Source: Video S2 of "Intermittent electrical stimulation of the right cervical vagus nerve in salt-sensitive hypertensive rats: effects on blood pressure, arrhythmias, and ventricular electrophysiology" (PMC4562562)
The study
The authors make Dahl salt-sensitive male rats hypertensive with an 8% NaCl diet, give them a working or a nonfunctional vagus nerve stimulator for 4 weeks, then remove the hearts and study their electrical activity by optical mapping.

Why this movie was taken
It is the example from the untreated group (HTN-Sham, nonfunctional implant), recorded during a ventricular arrhythmia that was spontaneous or arose at the end of rapid pacing; a companion movie shows a stimulated heart. The isolated, perfused heart is stained with the voltage-sensitive dye di-4-ANEPPS, and contraction is stopped with blebbistatin. It is a phase movie: colour stands for the phase of the electrical cycle at each pixel; the colour key is not given. Single panel, ventricular surface; which ventricle faces the camera is not stated for this file. The camera ran at 1000 frames per second, 80 × 80 pixels over 12 × 12 mm. The movie has no printed clock, and many file frames are repeats, so time per file frame is uncertain.

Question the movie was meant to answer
How does electrical activity spread over the ventricular surface during the arrhythmia, and how organised and regular is it over time?

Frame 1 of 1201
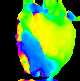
This is an isolated, perfused rat heart, base with atria and great-vessel stumps above the ventricles, apex at the far end. Its myocytes are coupled through gap junctions: sodium current fires each cell, charge flows into its neighbours, and potassium currents then repolarise it. In sinus rhythm the His-Purkinje network activates the ventricles almost together. Salt-induced hypertension typically brings hypertrophy and fibrosis, which can slow conduction and favour re-entry. Blebbistatin blocks myosin, so di-4-ANEPPS fluorescence reports voltage without contraction, here converted to position in the electrical cycle. The movie tests how orderly the arrhythmia is in an animal without vagal stimulation.

The ventricle is now far out of synchrony, but on a large scale. One broad territory, from the base down one flank, shares nearly one phase; an oblique band reaching the apex sits in another, and beyond it a strip of the opposite margin differs again. This suggests one or a few broad waves rather than fragmented fibrillation. The long border could be a wavefront or a recovering tail; one frame cannot give direction. Near the apex several phases converge around a small spot, possibly a re-entry pivot, but weak edge signal could mimic this, so it must persist to count.

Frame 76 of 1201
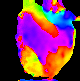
The arrhythmia is carried by large propagating waves, and the ventricle completes a little over one full cycle, with mid-ventricle returning to its starting phase after roughly 55 file frames. Myocytes pass through one stretch of the phase sequence quickly, probably the upstroke, and linger in another, probably recovery.

Excitation first leaks from the oblique band into the broad territory at one mid-border site, then fans out toward base and apical flank. Meanwhile a new front enters from the band-side margin, reaches the oblique line and nearly stalls along it, then crosses on a wide front. Such slowing probably reflects incompletely recovered sodium channels or poor coupling; fibrosis cannot be seen here. A second front descends from the base, so the route differs between the two cycles.

Entry at the margin is compatible with re-entry around the unseen side, or a focus there. The apical spot in my first note did not persist as a pivot.

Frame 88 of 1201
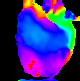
Most of the ventricle is now probably in its upstroke, because its phase advances through the quickest stretch of the cycle: the rate rises from about 0.013 to 0.019 cycle per file frame, and most regions gain a fifth to a quarter of a cycle in 12 file frames. The mid-ventricle leads. The two apical flanks, which were well behind and sharply bordered, are recruited as their lagging islands shrink from the edges inward, and the stalled oblique border softens into a shallow gradient. Excitation therefore spreads as one broad, shallow front that reaches the apical flanks last.

Two exceptions matter more. On the oblique basal line, and at the margin next to the advanced basal strip, nearly all phases converge on a point. Both points last through the interval with little drift, and the phases turn around them in opposite senses. This suggests a counter-rotating pair, as in figure-of-eight re-entry, but neither completes a turn here. In other phase maps such points also arise falsely at the ends of block lines (PMC13705599), and mixed signal at the basal boundary or weak margin could mimic them, so a full rotation is the test.

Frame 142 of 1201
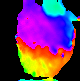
The ventricle becomes more orderly: the two candidate pivots are lost, and its myocytes pass through most of a cycle as one broad base-to-apex sequence. The marginal pivot slips toward the apex and vanishes first; the basal one slides up to the atrial boundary and then disappears. Neither showed a sustained rotation, which weakens my figure-of-eight reading, although a circuit could persist on the unseen side.

The basal flank next to the former marginal pivot now leads, mid-ventricle follows, and the apical flank across the oblique line is last. Phase advances fastest early, as most cells leave the probable upstroke, slows by more than a third through what is probably recovery, and begins to quicken only at the end. The basal two-thirds then cross one transition almost together, possibly the foot of a new upstroke; the jagged edge there is probably where the phase scale wraps, not a broken wavefront. The same apical flank lags throughout, suggesting slow conduction or late recovery that is partly fixed in place, though fibrosis remains a guess.

Mid-ventricle gains only about 0.8 cycle in 54 file frames, so cycle length probably varies, if playback is uniform.

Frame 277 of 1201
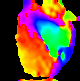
The marginal flank of the ventricle becomes the lead site, and its faster rhythm ends in localised conduction failure, so the order I described at the last frame was temporary. The wedge it drives fires about every 57 file frames, while the apical flank beyond the oblique line fires about every 65, so the crossing delay grows: roughly 16 file frames for the wave already under way, then 23 for the next. The last wave fills the wedge, yet at the oblique line the flank is still in its slow phase, probably recovering. The flank completes about two cycles while mid-ventricle completes about 2.4. Growing delay before failure suggests that each wave arrives earlier in the flank's recovery, before its sodium channels are ready.

The block is partial: toward the base the wedge border still grades through intermediate phases, as a propagating front would, while apically it abuts the late flank abruptly. Where the two segments meet, the phases converge, suggesting a wavebreak. Similar points appear at the wedge's basal and marginal corners. None has yet rotated, so re-entry and a hidden focus both remain possible.

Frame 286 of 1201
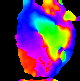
The block at the oblique line now holds along almost its whole length, and the wave keeps travelling only through its basal side. There the front moves a little further toward the base. Along the apical side the abrupt edge softens into a rim that passes into the recovery phases ahead of the wedge interior, as expected where a wave dies out. Myocytes at this edge probably repolarise early because they lose current to recovered neighbours.

The apical flank is not excited across the line; instead it advances in order from base to apex. Its basal end is already entering the probable upstroke while its apical end still waits, so excitation seems to be arriving around the line rather than through it. The wavebreak persists, drifting about 1.5 mm basally along the line, and its partner at the wedge's basal-marginal corner also persists. Phases turn around them in opposite senses, reviving my figure-of-eight idea, but neither completes a turn.

A small island beside the apical margin enlarges, and the wedge cuts off a neighbouring lagging pocket. These could be tiny wavebreaks or mixed signal.

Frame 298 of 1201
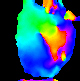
Excitation is now getting around the line of block through the base, which makes figure-of-eight re-entry the best-supported reading so far. The wave that left the basal side of the wedge spreads across the base into the flank beyond the oblique line. That flank then advances in order from base to apex, including cells the wave could not reach directly. The detour probably gave their sodium channels time to recover. Around the wedge's basal-marginal corner, a narrower limb turns the opposite way, toward the margin.

Both pivots stay nearly fixed, and the earlier basal drift along the line has stopped. Phases sweep around each by only part of a turn. Meanwhile the wedge moves on, probably into repolarisation, apical and marginal parts first, so it may be excitable when the limbs return. The test is whether they re-enter it.

An early patch at the apex could be a separate entry from the unseen side. The small lagging pocket merges with the margin, so it was not a lasting pivot.

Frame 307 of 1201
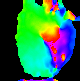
Both limbs of the suspected figure-of-eight advance, and the wedge between them nears re-excitability, but re-entry is not yet complete. Beyond the oblique line, the apical half of the flank moves quickly through what is probably the upstroke and almost catches up with its base. The early apical patch merges into this activity and may have helped it along, so the basal detour may not be the flank's only source. The front now presses against the line from the far side, a narrow band of intermediate phases edging toward the wedge.

The wedge passes deeper into recovery from apex toward base, with a few lagging islands, so its apical part should accept a wave first. The limb turning toward the margin also progresses, more slowly.

The pivots do not stay fixed, as I had suggested: the oblique-line one slides roughly a millimetre toward the apex, the other slightly toward the margin. Their opposite senses persist, but neither completes a turn.

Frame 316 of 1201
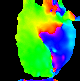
The wedge now begins its probable upstroke, and tissue near the ventricular margin is ahead of the middle, so the returning excitation comes at least partly from the marginal limb. Mid-wedge cells advance about a fifth of a cycle and overtake the wedge's apical part, correcting my expectation that the apex would be excitable first; the flank beyond the oblique line, probably already excited, advances about an eighth. Along the middle of that line, a thin band of intermediate phases still joins flank to wedge, and a small spot just inside the wedge moves ahead of its surroundings. The flank fired there roughly 15 file frames earlier, so current across the line may provide a second entry, but no front is seen crossing from the line alone.

Nearer the apex the bridge breaks: the lagging wedge strip meets the flank abruptly, with new phase convergences at the gap's edges, suggesting local block or mixed signal.

The oblique-line pivot holds nearly still. Its partner drifts about 0.6 mm toward the base and margin, so it may be lost at the atrial boundary, as before. Neither pivot completes a turn.

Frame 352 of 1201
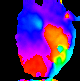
The suspected re-entry now closes once. The middle of the wedge fires almost as a unit, just after its marginal side and roughly 15–20 file frames after the flank across the oblique line, so entry from the marginal limb and entry through the line are both possible. A broad front then climbs to the base within about 15 file frames, while the apical strip lags. A hidden source could still contribute.

Most of this front dies beside the atria, where the base is still in slow phases, probably refractory. A narrow tongue slips past the basal end of the oblique line into the basal flank, just before a small core there leads the next upstroke. The circuit may thus have started another lap, although the flank fires after its usual interval of about 66 file frames and could be driven otherwise.

The oblique-line pivot slides along the wedge's basal border and disappears; its partner cancels near the basal-marginal corner. A new convergence of the opposite sense to that partner travels about 2.6 mm down the margin, and another persists on the apical oblique line. Lagging islands beside that margin may be slow tissue or weak signal.

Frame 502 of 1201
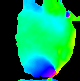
The ventricle moves from suspected re-entry to nearly synchronous cycling: its basal two-thirds now share almost one phase, and only the apex clearly lags. The wedge is first excited last, closed in on from the margin, base and flank together, so the wave ends inside it instead of re-emerging at a base that has already fired. Synchrony returns over more than two cycles because the wedge completes roughly 2.6 and the flank beyond the oblique line roughly 2.4. The wedge cycles about every 57 file frames and the flank about every 66, if playback is uniform. Probably both regions come to be excited by one broad wave, with no excitable gap left on this surface for the old circuit.

A pair of opposite convergences forms where the wedge meets the basal flank, then cancels as the wedge closes the phase gap. The pocket beside the apical margin stays out of step longest; much of it advances nearly a cycle less than the wedge, as if it missed a beat, then falls into line. Mixed signal could contribute.

A phase convergence persists or re-forms along the apical oblique line and now sits at the apical margin, where signal is weak. It could seed another wavebreak, but no sustained rotation is seen, and a hidden source remains possible.

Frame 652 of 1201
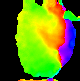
The near-synchrony is now breaking down, because the ventricular margin on the old wedge side runs ahead of the rest. The body completes about 2.3 cycles, roughly 66 then 60 file frames each if playback is uniform, while the marginal strip widens its lead from about 0.2 to 0.4 cycle. Most myocytes are probably in slow recovery, but the strip has already moved into what is probably the next upstroke, joined to the body by a steep phase gradient. A new wave therefore seems to enter from the unseen side, from a focus or a hidden circuit. Near frame 601 most of the ventricle flashes to one phase and partly steps backward before resuming; cells cannot do that, so this is a processing fault, not a synchronous beat.

The apex lags in each cycle. The oblique line also returns as a step, with the wedge ahead of the flank beyond, strengthening the case for partly fixed slow conduction there. Small phase convergences near the apical margin come and go without rotating.

The atrial region slips out of phase, cycling about once per 111 file frames, little more than half the ventricular rate. This suggests atrioventricular dissociation, although weak signal there could contribute.

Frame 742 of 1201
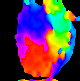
The wave that entered from the margin breaks up in the wedge, and for the first time one pivot completes roughly a full turn, strengthening the case for re-entry on this surface. Excitation also emerges early inside the wedge and spreads into the flank from base to apex. A mid-wedge patch that had started its probable upstroke is soon back among late-recovery phases, too early for a normal cycle. Its response probably aborted, leaving block on one side and tissue ready to fire later.

The circuit uses that gap. The wave crosses the oblique line from flank to wedge, climbs the wedge to the base, then re-enters the basal flank and heads for the apex again. The turn takes about 60 file frames, close to earlier cycle lengths, so it could now set the rhythm. Its pivot first holds on the oblique line, then shifts about 2.5 mm basally, suggesting a functional rather than anchored core. Small islands by the apical margin do not rotate, and a hidden source could still contribute.

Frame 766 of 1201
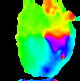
The circuit survives into a second turn: excitation runs through the apical flank, crosses the oblique line and climbs the wedge again. Flank cells toward the apex race through the probable upstroke and settle into slower phases, while the late wedge pocket is invaded from the line and the apical side, leaving a broad front facing the base. The base ahead is still mostly in slow phases, so its recovery probably decides whether the turn closes.

The pivot does not anchor. The phase difference across the base disappears, the old convergence cancels, and a new one takes over about 1.5 mm away, apically along the line, as expected of a meandering functional core.

An opposite convergence at the wedge's marginal corner again suggests figure-of-eight re-entry. However, the marginal strip and the two nearby islands hardly advance while other tissue moves about a quarter to half a cycle, so weak or mixed signal may create that partner. One island simply blends in as its neighbours catch up.

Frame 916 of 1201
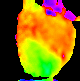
The circuit does not last, so my suggestion that it could set the rhythm was wrong. The base recovers in time to admit the front climbing the wedge, but it then cycles almost as one sheet, with flank and apex following. The pivots, briefly split among small islands along the oblique line, are displaced to the apical margin and vanish as the ventricle regains near-synchrony. Probably this broad excitation leaves no excitable gap for the circuit.

The marginal strip advances only about a quarter cycle while the base completes one. It then falls into line roughly a cycle behind, suggesting a missed beat, though weak signal could contribute. Next it leads again, as before the earlier breakup, so a hidden source remains possible.

New convergences by the apical margin disappear without a demonstrated turn. The base completes just over two cycles of about 70 file frames, slightly slower than the circuit. The apical flank still lags across an oblique boundary, now graded rather than blocked, supporting partly fixed slow conduction.

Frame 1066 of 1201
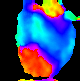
The ventricle settles into a repeating, organised rhythm in which basal tissue leads and the apical flank follows about a quarter to nearly half a cycle later, most likely one response per wave. Most of the body completes about two and a half cycles at roughly 60 file frames each, if playback is uniform, and the phase pattern nearly recurs after two.

The delay keeps forming along the same oblique line, strengthening the case for partly fixed slow conduction or late recovery. Now the body has probably passed its upstroke while the flank beyond still waits; two cycles earlier, part of it was already firing at about this stage. No block is shown.

The marginal strip's lead fades and the opposite basal flank takes over, while the wedge base near the atria falls behind, so entry probably shifts. The small apical-margin pocket blends in. No convergence completes a turn, though a hidden source remains possible. The atrial region again advances out of step, consistent with dissociation or weak signal.

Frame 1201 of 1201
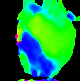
The rhythm stays organised to the end of the movie, but each beat conducts less uniformly than my last note implied. Most of the body completes about 2.3 cycles of roughly 60 file frames each, if playback is uniform. The same basal-flank core leads, while the wedge base lags and the apical flank fires later across the oblique line. That lag narrows from about 0.4 cycle to under 0.2 and then reopens, so conduction there varies around a partly fixed delay.

Within the apical flank, one strip beside the margin fails to fire with its neighbours. The wave passes it, curls around its apical end and climbs back toward the base inside it, making part of a turn around the convergence there. Cells near its apical end complete this late response; those at its basal end start, fall back and miss the beat, probably because the front meets poorly recovered or poorly coupled tissue. No full rotation follows.

On the old wedge side, the outermost marginal strip first leads, then barely advances for most of a cycle, suggesting another missed beat or weak signal. The apical margin finally runs ahead of its flank, so a hidden entry remains possible, though phase calculated this near the recording's end is less reliable.

Overall, broad waves predominate, with transient block and brief re-entrant episodes.

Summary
Ventricular myocytes fire on sodium current, excite their neighbours through gap junctions and must recover before firing again, so mismatched recovery can bend or block a wave. In this heart, broad waves recur about every 55–70 file frames. True times are uncertain. Early waves slow at an oblique line between wedge and apical flank (frames 1–142). From about 80 to 620 the wedge cycles near 58 file frames and the flank near 66; the crossing delay lengthens until a wave from the wedge-side margin is blocked at the line (277–286). Excitation detours through the base (298–316) and the wedge fires again by 352, probably as figure-of-eight re-entry. Soon afterwards a wave closes in on the wedge from all sides, and the ventricle becomes nearly synchronous by 502. By 652 the margin leads again. Between 652 and 742 a wave breaks up, and one pivot completes about one turn. The circuit starts a second turn by 766, but its core wanders and is gone by 916. From then to 1201, basal tissue leads and the apical flank follows late; near 1130–1160 a wave curls back into one slow strip and dies. A source on the unseen side could have contributed throughout.

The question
The movie answers partly. Excitation spreads mainly as one or a few broad waves, often from the base or margin, so this is not sustained, fragmented fibrillation. Regularity is intermediate: organised near 502 and 916–1201, disrupted by block and wavebreak at 277–352 and 652–766. The flank stays steady while the wedge varies, and lead site shifts. Re-entry is transient, and its origin is unsettled because only one surface is seen; phase convergences can also be false at block lines (PMC13705599). The phase jump at frame 601, and phase at both ends of the movie, are probably processing effects. The companion stimulated heart cycles more evenly, but one heart of each kind cannot show what hypertension or stimulation changes.

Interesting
The oblique line repeatedly hosts delay or block (277, 316, 1201). It may mark fibrosis, a change in fibre direction, the interventricular junction or delayed recovery. In other isolated rat hearts, a line of block between the ventricles lets them run at different rates (PMC6456660), which would fit the two rhythms here. I am fairly confident the line recurs, but not of its cause. Pacing from both sides at several rates, then histology and connexin-43 staining, would separate these.

Re-entry ends as broad basal excitation takes over, while pivots drift to the margin (766–916). Loss of the excitable gap could explain this, with moderate confidence. Panoramic mapping, and pacing timed to the gap, would test it and reveal hidden circuits.

The wedge-side margin alternately leads and seems to miss beats (652–916, 1201). It could lie near an entry point and have patchy recovery or coupling. Confidence is low, because weak edge signal can distort phase. Unprocessed voltage traces, a rotated view and local electrodes would show whether those cells truly skip a beat.

